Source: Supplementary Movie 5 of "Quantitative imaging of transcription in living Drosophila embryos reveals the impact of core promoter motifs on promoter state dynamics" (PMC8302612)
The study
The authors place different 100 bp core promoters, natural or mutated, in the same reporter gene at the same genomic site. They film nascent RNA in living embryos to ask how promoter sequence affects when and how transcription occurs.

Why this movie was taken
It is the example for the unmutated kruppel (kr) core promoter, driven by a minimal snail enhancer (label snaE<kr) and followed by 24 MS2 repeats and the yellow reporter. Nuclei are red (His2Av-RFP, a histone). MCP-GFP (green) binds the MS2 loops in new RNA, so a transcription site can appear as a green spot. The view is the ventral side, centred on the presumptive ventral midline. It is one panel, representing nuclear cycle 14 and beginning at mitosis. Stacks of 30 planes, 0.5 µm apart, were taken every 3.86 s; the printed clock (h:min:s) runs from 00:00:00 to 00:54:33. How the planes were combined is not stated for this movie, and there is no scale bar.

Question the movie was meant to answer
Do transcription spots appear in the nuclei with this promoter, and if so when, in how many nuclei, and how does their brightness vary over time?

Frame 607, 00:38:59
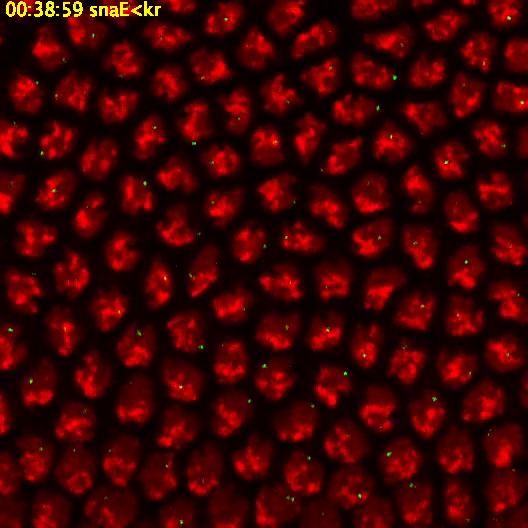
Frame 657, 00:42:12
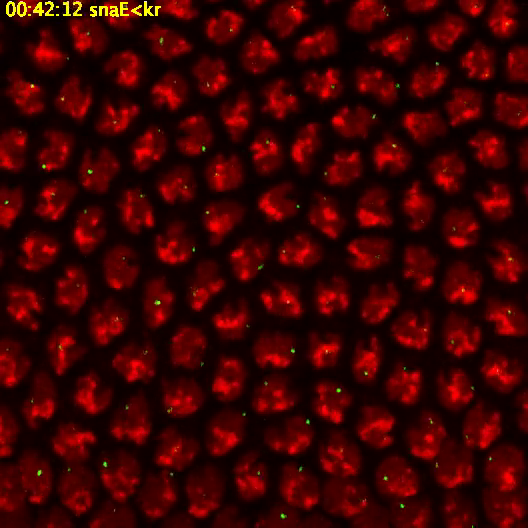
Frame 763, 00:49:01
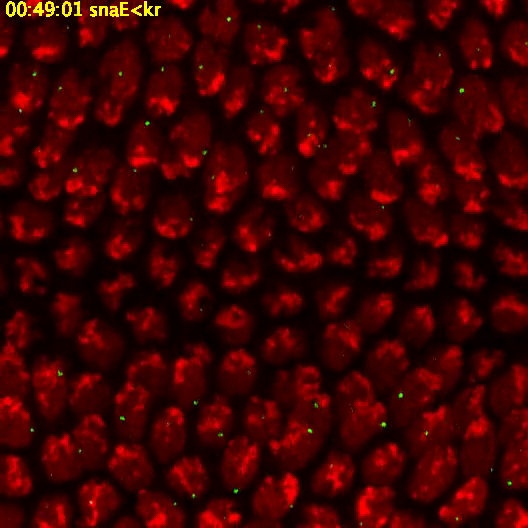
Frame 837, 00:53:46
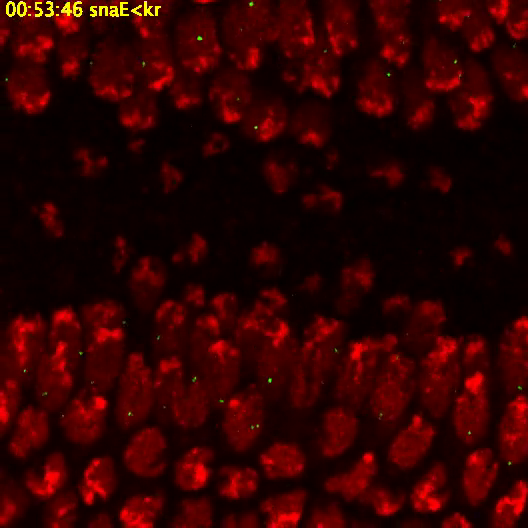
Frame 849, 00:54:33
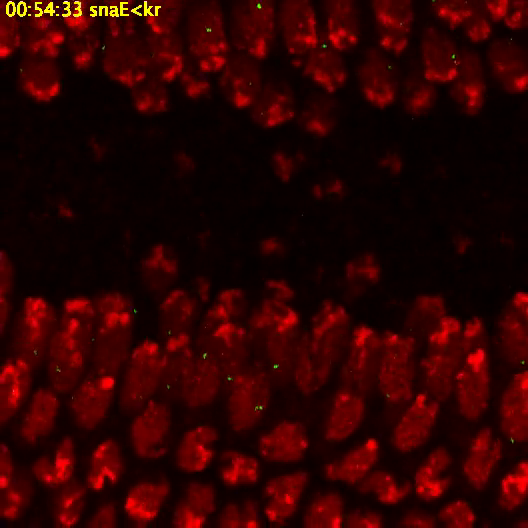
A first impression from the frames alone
Midline reporter spots disappear minutes before midline chromatin leaves view. Seen: the midline band loses nearly all its strong MCP-GFP spots between about 00:45:10 and 00:47:44, while its His2Av-RFP signal is present and only slightly dimmer. Loci on both flanks stay bright. Two readings remain open. The midline loci may be shutting off as constriction begins, or the loci may lie basal to the heterochromatin and leave the imaged depth first. The first would link transcription to position or mechanical state; the second would be a depth artefact that biases late counts.

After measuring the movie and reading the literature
Midline transcription spots vanish before sinking nuclei
As the fly embryo starts to fold inward along its belly, glowing transcription spots at the midline disappear up to about three minutes before the nuclei fade, probably because sinking nuclei leave the imaged depth with the gene's end first, although a partial real drop in gene activity cannot be excluded in this movie.

The loss is real. In the midline core of Movie 5, the fraction of nuclei with a bright spot falls from 0.43 (frame 653) to zero (761), while both flanks hold or rise. Bleaching or a global focus change would affect the flanks too.

The cause is not shown. The deciding measurement, the z-position of spots, is not in a projected movie. The reader left two readings open: gene shut-off, or a locus lying below the heterochromatin that leaves the imaged volume first.

What is seen fits sinking. As spots vanish, midline nuclei shrink to small caps (1477 to 920 px, frames 725-761). Bright chromatin halves 15 s to 1.3 min after spots; the band-mean red that seemed nearly unchanged halves 2-3 min after. Four other raw movies repeat the order, and in narrow furrow strips visible nuclear area predicts spots in 4 of 4 after allowing for time and position: large nuclei carry spots in 40/57, 93/108, 32/53 and 47/69 nucleus-frames, the smallest in 0/27, 1/52, 0/15 and 1/19 (Movies 6, 4, 7, 8). Side-on flank nuclei show heterochromatin at the furrow-facing tip and spots away from it, with a modest excess over random nucleoplasm (63-85% against 52-81%). Apical heterochromatin is known at this stage.

Some measurements go the other way. In Movie 5's own core, visibility has no clear effect once time is included, and time does. At matched bright-chromatin area, core nuclei have fewer spots than flank nuclei (23/108 against 51/105). Large late nuclei are below pre-furrow levels in all five movies (Movie 5: 102/264 against 344/519). The mild early decline precedes the loss of area. A 2D outline does not shrink until the widest level of a nucleus is passed, so early clipping could produce all of these, but so could a partial real fall in output.

I therefore favour depth clipping as the main cause in Movie 5 (about 75%), with a real fall as main cause at about 15% and as a contributor at about 30%. The claim covers this snail-enhancer reporter, in five embryos, at one insertion site.

The source paper plots roughly the first 30 min, pooled over the mesoderm, so its curves are unaffected. The nearest paper opened reports increased mesectoderm transcription at gastrulation, with a Z check. What remains is a caution: late midline spot counts from projections should be conditioned on how much of each nucleus is visible.

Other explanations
(a) Midline reporter output falls as constriction begins, as main cause in Movie 5: about 15%. For: time outperforms visibility in the core; large core nuclei drop to 24/97 then 4/39; matched core is below flank; large late nuclei are below baseline in 5 of 5 movies. Against: area predicts spots strongly and time does not clearly in 4 of 4 other movies; large furrow nuclei still transcribe in 93/108 (Movie 4) and 40/57 (Movie 6).
(b) Clipping plus a modest real fall in Movie 5: about 30% (overlaps the main explanation). Not separable without stacks, because a 2D outline does not shrink until the widest level of the nucleus is passed.
(c) Dimming with depth rather than hard clipping: related optical cause, likely small; remaining spots fall from 70 to 58-66.
(d) Bleaching, compression, display scaling: about 1%; same-frame flanks stay equal or brighter.
(e) Leaving the snail domain: not expected at the midline. The bottom edge at frame 840 loses spots with red intact, most simply tissue arriving from outside the domain (inference); a separate event.

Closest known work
Nearest: PMC9183233 (opened, passages). MS2 imaging through Drosophila gastrulation reports an INCREASE in mesectoderm enhancer activity at mesoderm invagination and checks Z position (R2 of 0). Same: live transcription against gastrulation movements, with depth as a confound. Differs: mesectoderm rather than furrow mesoderm, opposite sign.
PMC8116211 (opened, passages): apical pericentromeric heterochromatin, arms reaching the nuclear bottom. Supplies the geometry; no MS2 or furrow.
PMC7054018 (search result only): mesoderm invagination review.
Left as new: only that spots go before chromatin in projections of this reporter (5 of 5 raw movies), a caution about imaging rather than a biological finding.

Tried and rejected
My first version sorted nuclei by area over wide bands and concluded that visible furrow nuclei transcribe normally. That mixed position, time and possibly merged nuclei, so I repeated it in narrow strips with an area cap: it holds in 4 of 4 other movies in weaker form, but is weak in Movie 5's core. Maximum red as visibility also fails to recover earlier levels: in the core, the brightest class is 22/58 late against 81/149 earlier. Band-mean red is a poor depth measure. Spot-aligned mean images are clear above the furrow in Movies 4 and 7 but inconsistent below; one band (Movie 6, below) has the opposite sign. A check returned no output and was rerun. A check spot counts for Movies 7 and 8 included background and were discarded. Single-spot fade kinetics and nucleus tracking were not done.

